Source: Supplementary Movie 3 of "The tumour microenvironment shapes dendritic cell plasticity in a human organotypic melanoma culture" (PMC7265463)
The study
The authors rebuild human skin containing melanoma by seeding fibroblasts, keratinocytes and melanoma cells on decellularized human dermis. They then inject human blood dendritic cells (the CD1c+ CD14- type called cDC2) into the dermis and study these cells in the tumour surroundings.

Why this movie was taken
It is part of the live imaging of injected dendritic cells and tumour cells in the intact culture. Dendritic cells carry the membrane dye PKH26 (magenta); melanoma cells of the human BLM line express GFP (green); second harmonic generation (gray) shows collagen fibres of the dermis. Two-photon time-lapse, single panel. Imaging sessions began about 4 h after injection. The description gives 16 time points, 2 min apart (32 min). The file has 48 frames, three times as many; the reason is not stated, so consecutive frames may not be 2 min apart, and changes between them may not all be changes over time. Scale bar 20 µm.

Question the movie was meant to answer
How do the dendritic cells and the tumour cells behave, and where are they relative to each other over time?

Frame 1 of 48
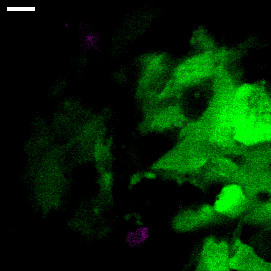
This culture rebuilds a melanoma growing in human skin. BLM melanoma cells fill themselves with cytosolic GFP, and cDC2s, injected into the dermis about 4 h or more earlier, carry PKH26 in their membranes. In skin, cDC2s patrol by amoeboid crawling, extending and retracting processes, sampling material from nearby cells and, once activated, carrying antigen to lymph nodes to prime T cells. The culture has no draining node, so the movie asks the local question: do these cells roam, and do they touch or avoid tumour cells?

At the start, the melanoma cells form a crowded nest with little visible space between many neighbours, while spread and elongated cells lie at its edge. One intensely GFP-rich cell is compact and rounded; it may be preparing to divide, dying or simply expressing more reporter. A fainter group lies beside the nest, probably partly outside the focal plane. Gaps within the tumour could hold matrix or unlabelled cells; no collagen signal is evident here.

The cDC2s are sparse and outside the main nest. One, roughly 15 µm across and without obvious long dendrites, sits next to small GFP-positive fragments or processes, close enough for possible contact, but uptake is not shown. Another is faint and diffuse, probably at a different depth.

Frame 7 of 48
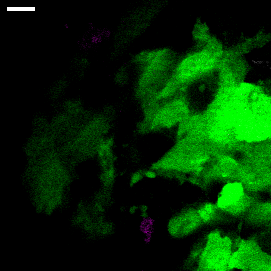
The cDC2 below the nest is reshaping rather than travelling freely. It changes from a compact body into a narrow one about 18 µm long with a trailing tail. Most of this change comes early, and the elongated form then persists. A polarised front and contracting rear, driven by actomyosin, would probably produce this. The cell shifts about 8 µm, but the GFP-positive fragments beside it and much of the nest drift the same way, leaving perhaps 3 µm of movement of its own. It stays beside those fragments, consistent with probing or holding contact, though no uptake is visible. The fainter cDC2 also stretches out but remains outside the tumour; the brief PKH26 brightening in both cells is probably a detection effect.

The melanoma cells keep their neighbours, and the GFP-rich rounded cell neither divides nor fragments. A faint collagen strand now appears beside the nest, so matrix lies there, probably brought into focus by tissue drift. Uncertain frame timing prevents a reliable crawling speed.

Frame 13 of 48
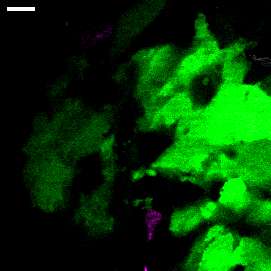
The cDC2 near the fragments has become more clearly polarised, with its front pressed up close to them. The end facing them spreads from about 10 to 12 µm wide while its narrow tail stays almost in place, making a wedge about 22 µm long. Actin-driven protrusion at one end with a still-attached or lagging rear would produce this, so the cell is stretching before any net crawling. Its front advances about 8 µm and the GFP-positive fragments shift about 6 µm the same way, whereas other melanoma structures move roughly 2–5 µm. Tissue drift therefore explains part of the motion; the fragments may also be pushed by the cDC2 or carried with the same matrix. The gap between front and fragments is about 1 µm or less for most of the interval, so brief surface contact is plausible, but they remain outside the PKH26-labelled body and uptake is not shown.

A small, strongly PKH26-labelled structure enters at the field edge. The visible part is only about 2 µm wide, so it is more likely a cDC2 process or shed fragment than a whole cell body. The melanoma nest keeps its arrangement. Its apparent GFP increase is abrupt and shared, so it reflects detection rather than expression.

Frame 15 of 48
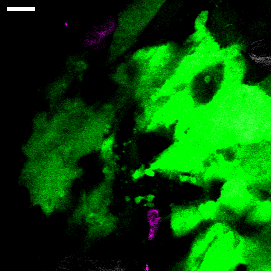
The cDC2 near the fragments keeps remodelling without crawling away, while a melanoma process becomes visible beside it. Its spread front narrows from about 12 to 10 µm, turning the wedge into a more even rod, still about 22 µm long. Both ends stay almost in place, so the broad front looks like a brief probe rather than the first step of migration. Cortical actomyosin probably draws the front in, although a slight tilt or focus change could look similar. The GFP-positive fragments move only about 2 µm and remain about 1 µm from the front, with no visible uptake.

From the nearest melanoma cell, a thin GFP-positive process about 7 µm long now spans the gap toward the cDC2's flank. It may be extending or only emerging from the background, but it offers a second possible site of tumour contact.

The fainter cDC2 now lies against an elongated melanoma cell at the nest's edge, but both are dim enough that they may sit at different depths.

The melanoma nest keeps its layout, including the dark oval space containing a small GFP-positive body. GFP, PKH26 and the collagen signal all strengthen together, which points to changed detection or depth rather than expression or new matrix.

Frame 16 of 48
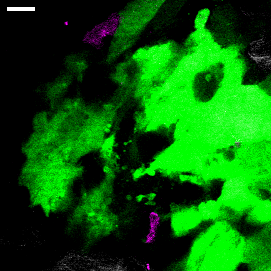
The cDC2 near the GFP-positive fragments now draws back from them. Its narrowed front retreats about 2 µm and its tail extends about as far the other way, so the whole rod shifts at nearly constant length. The fragments move about 1 µm in the opposite direction, opening the gap from roughly 1.5 to 5 µm. Drift shared by both cannot explain this, so the fragments are not firmly attached to the cell. The cell probably ended a brief probe by retracting its front through actomyosin contraction, although a change in optical section could exaggerate the withdrawal.

As it leaves the fragments, its two ends lie near other tumour material: the thin melanoma process now comes within about 2 µm of the front, and a faint GFP-positive structure appears at the tail's tip.

The other cDC2 is better resolved and borders the elongated melanoma cell along one side. Both now look sharper, making a shared depth and real contact more likely, but their membranes cannot be resolved.

The dim melanoma group, its small GFP-positive bodies and the collagen all become clearer together, so a focus shift is likelier than new expression or matrix. The nest keeps its arrangement.

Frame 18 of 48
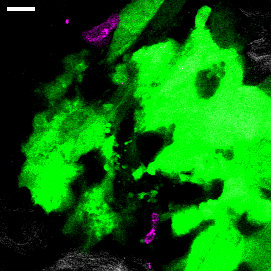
The cDC2 near the GFP-positive fragments is shifting its bulk away from them. The end facing them thins and dims while the opposite end swells into a lobe, yet its length hardly changes. Cortical actomyosin contraction in the old front could push cytoplasm rearward, and the cell may be starting to reverse its polarity, though it has not clearly travelled. The gap widens from roughly 5 to 7 µm because the fragments and surrounding tissue drift about 2 µm the other way while this cell lags. Its thinned end now lies within about 1 µm of the melanoma process, so the cell may be exchanging one tumour neighbour for another. The faint GFP spot at the swollen end brightens and partly overlaps the PKH26 signal there, which fits surface contact or overlap in depth; nothing shows uptake.

The other cDC2 gains a smoother, bean-shaped outline and still borders the elongated melanoma cell, making this its steadier association.

The dim melanoma group, collagen and small bodies in the dark oval space become clearer together, pointing again to a deeper or shallower optical section. That shift could also contribute to both cDC2 shape changes. The nest itself keeps its arrangement.

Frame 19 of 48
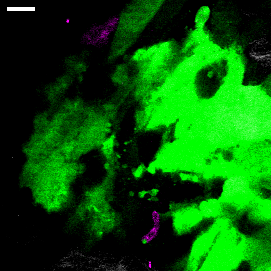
The cDC2 near the GFP-positive fragments now touches, or overlaps, tumour-derived material at both ends. At its far end the GFP spot, about 3 µm across, sits right at the tip with PKH26-labelled membrane around roughly half of it. It brightens while most GFP dims, so it is probably in this section, and a melanoma fragment or bleb is a likely source. cDC2s can engulf such material, but this could equally be surface contact or overlap in depth, and internalisation is not shown.

The cell bows into a curved rod of about 24 µm. Its near end stays about 7 µm from the original fragments but now meets the thin process of the neighbouring melanoma cell with no resolvable gap. The swollen lobe has evened out somewhat, which weakens my suggestion of a polarity reversal.

The other cDC2 turns diffuse as the dim melanoma group and collagen fade, pointing to a changed optical section rather than lost reporter or broken contact. The nest keeps its arrangement.

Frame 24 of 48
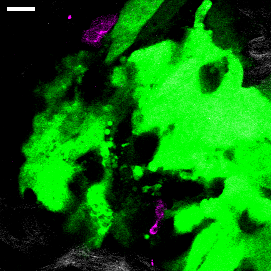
The cDC2 near the fragments stretches back toward the original fragments and pulls its rear slightly clear of the GFP-positive spot. The spot stays touching at first, then a gap of about 1 µm opens. The rear moves about 6 µm, but roughly 4 µm of this is drift shared with the spot and the fragments, so its own retraction is only about 2 µm. The front advances further, about 8 µm, and halves its distance from the fragments to nearly 4 µm. So far this piece has not been taken up; whether they had truly touched, or have truly parted, is close to the limit of what this section can resolve.

The leading end becomes broad and faint where it lies against the thin melanoma process, while the rear narrows to a neck ending in a small PKH26-rich ring. Rear actomyosin contraction probably pushes cytoplasm forward, as in amoeboid crawling. The ring could be a contracted tail or a vacuole; no GFP is evident inside.

The other cDC2 keeps its place along the elongated melanoma cell, supporting a stable association. Round GFP-positive bodies, probably blebs or shed vesicles, sharpen at the dim melanoma group's edge as that group and collagen strengthen, again suggesting a focus change. The nest holds its arrangement.

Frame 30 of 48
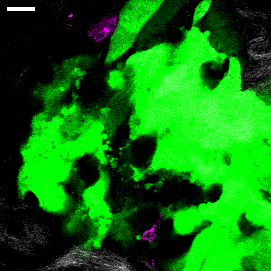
The cDC2 near the fragments reverses, returning to the GFP-positive spot from which it had pulled slightly away. The end nearest the original fragments draws back about 10 µm and thins to a strand, whose tip still meets the thin melanoma process. This is the expected look of a cell whose old front remains stuck to something while the body leaves, so adhesion to that process is plausible. The far end, with its PKH26-rich ring, first stays narrow, then swells into a wedge about 11 µm wide that meets the spot. Cortical actomyosin contraction probably drives cytoplasm into a new front, making this back-and-forth probing more than directed travel. The spot then shifts about 6 µm outward ahead of that front, against roughly 2 µm for nearby melanoma cells, so the cDC2 is probably pushing or carrying it. It remains at the cell's edge, with no uptake shown.

The other cDC2 becomes more compact but still borders the elongated melanoma cell, a lasting association. The dim melanoma group's round bodies persist, and a thin GFP-positive strand beside them lengthens, either a fine process extending or one coming into focus.

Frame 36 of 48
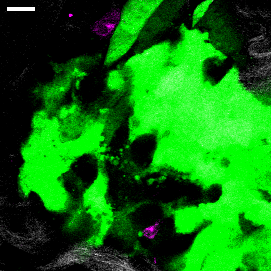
The cDC2 near the fragments pulls its strand off the melanoma process and rounds up. The strand tip stays within about 1 µm of the process at first, then leaves it by more than 5 µm without visibly taking GFP along. The cell shortens from about 25 to 16 µm, mostly in the first half of the interval. Cortical actomyosin probably draws this old rear into the body once its adhesion gives way. The GFP-positive spot moves about 3 µm in the same general direction as the cell's lower end and stays within roughly 2 µm of it, so the association outlasts the reshaping. Tethering is plausible, but the spot remains outside the PKH26-labelled outline, so uptake is still not shown.

The other cDC2 shifts about 3–4 µm along the elongated melanoma cell, which hardly moves. This looks like sliding along its surface, though the cDC2 also dims and may be changing depth.

Melanoma neighbours hold their arrangement. At the nest's edge, a GFP-positive rim separating a dark space from the collagen side disappears, through either process retraction or a changed optical section. Round bodies beside the other melanoma group rearrange locally, consistent with blebbing or mobile vesicles, without visible transfer to a cDC2.

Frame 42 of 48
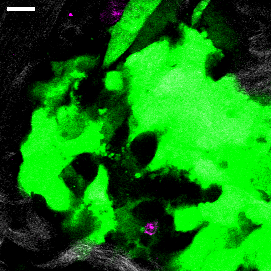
The cDC2 along the elongated melanoma cell is now the mobile one. Both its front and rear advance about 10 µm along that cell's flank while the melanoma cell's tip moves under 2 µm, until its front is cut off by the field edge. This strengthens my earlier reading of sliding. Weak, short-lived adhesion with actomyosin-driven flow would allow crawling along a tumour cell surface, though its diffuse PKH26 signal still leaves depth and direct contact uncertain. Just behind its rear, the melanoma cell's flank raises a GFP-positive bump about 3 µm across, perhaps a bleb or ruffle.

The cDC2 near the fragments finishes rounding, ending as a body about 10 µm across with no process visible. It shifts only 1–2 µm, as the surrounding tissue does, so it has stopped probing for now, perhaps pausing between protrusions. The GFP-positive spot closes its small gap and presses into the cell's edge, with PKH26 bordering nearly half of it. A weak GFP haze also builds within the cell's outline, but a faint melanoma cell has come into view on the same side, so overlap in depth is likelier than uptake.

The melanoma nest keeps its arrangement. Several small round GFP-positive bodies along its border fade while collagen strengthens, so a changed optical section is likelier than their clearance by cDC2s.

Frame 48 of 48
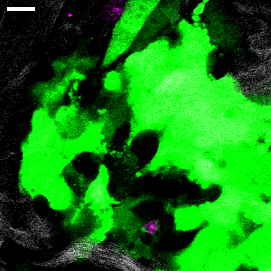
The melanoma cells now change more than the cDC2s. At the nest's edge, a slender process stays smooth and tapers onto the nest through the first half of the interval, then becomes a chain of rounded GFP-positive beads, each about 3–6 µm. The process has probably lost cytoskeletal support, letting membrane tension pearl it, although blebbing could look similar. Whether the beads separate is unclear, but this makes melanoma processes a plausible source of the GFP-positive fragments seen elsewhere. A cell in the other melanoma group gradually extends a spike about 5 µm long outward, over toward the faint melanoma cell beside the first cDC2, probably by local actin assembly.

That cDC2 stays compact, becoming slightly angular, with the GFP-positive spot still pressed into its edge but not enclosed. The weak GFP haze within its outline persists, and still cannot be told from the faint melanoma cell beside it. The other cDC2 creeps only about 2–3 µm further along the elongated melanoma cell, so its sliding was a bout rather than steady travel; the bump behind it is gone.

Across this movie, the visible cDC2s linger and probe at the tumour's margins; neither clear nest entry nor uptake is shown.

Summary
BLM melanoma cells form a cohesive nest, while sparse cDC2s explore its margins by changing shape, probably through actin protrusion and actomyosin contraction. The 48 frames all differ and change steadily, without repeats or a three-frame cycle, so they are probably successive time points, about 40 s apart if the stated 32 min holds. On that assumption, one cDC2 polarises and elongates against GFP-positive fragments during the first 9 min (frames 1–15), then withdraws from them. By about 12 min (frame 19) it meets a thin melanoma process at one end and a GFP-positive spot at the other. It stretches back toward the fragments by 15 min (frame 24), opening only about 1 µm from the spot, then reverses onto the spot and pushes it outward by 19 min (frame 30). Its trailing strand stays on the melanoma process until about 21–22 min (frames 32–34). It is rounded by about 27 min (frame 42), with the spot pressed into its edge.

A second cDC2 borders an elongated melanoma cell from about 9 min, then slides about 10 µm along its flank, mainly at 23–27 min. The nest largely keeps its neighbours, but a melanoma process becomes beaded by about 30 min. A small PKH26-positive structure, about 2 by 5 µm, is probably a fragment or process rather than a third cell. Drift and changing optical section affect GFP, collagen and shape throughout.

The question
The movie answers this partly. Both cDC2s stay outside the main nest but close to tumour cells or tumour-derived material. One probes back and forth between fragments, a melanoma process and a GFP-positive spot (frames 7–34), then rounds up (frames 36–48). The other lies along a melanoma cell and slides along it (frames 16–48). The melanoma cells mostly hold position, though their processes and surface bodies remodel.

Proximity is clear, with no resolvable gap at several sites; membrane contact is likely but not proven, because this is one optical section with drift. No uptake, killing or nest entry is shown: GFP haze within the first cDC2 late on overlaps a faint melanoma cell. Two cDC2s, no tumour-free comparison and uncertain frame timing prevent conclusions about attraction, avoidance or speed.

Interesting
A GFP-positive spot stays beside one cDC2 through contact, slight separation, return and rounding, and moves about 6 µm ahead of the returning front (frames 19, 24, 30, 48). It could be tethered for sampling or uptake. Confidence in repeated proximity is fairly high, in tethering low. Faster z-stacks with a melanoma membrane label and a pH-sensitive cargo dye would separate overlap, attachment and internalisation.

The same cDC2's old front thins to a strand whose tip remains at a melanoma process before letting go (frames 24–34). This suggests brief adhesion to a living tumour cell. Confidence in the sequence is fairly high, in adhesion moderate to low, since the process may lie just above or below. Z-stacks with both membranes labelled, and integrin blockade, would test it.

A melanoma process changes from smooth to beaded (frames 44, 48). Pearling or blebbing could shed material that cDC2s sample. Confidence in beading is fairly high, in shedding low. Actin and tubulin reporters, a death dye and tracking of beads in depth would test cause and fate, including phototoxicity at lower laser dose.

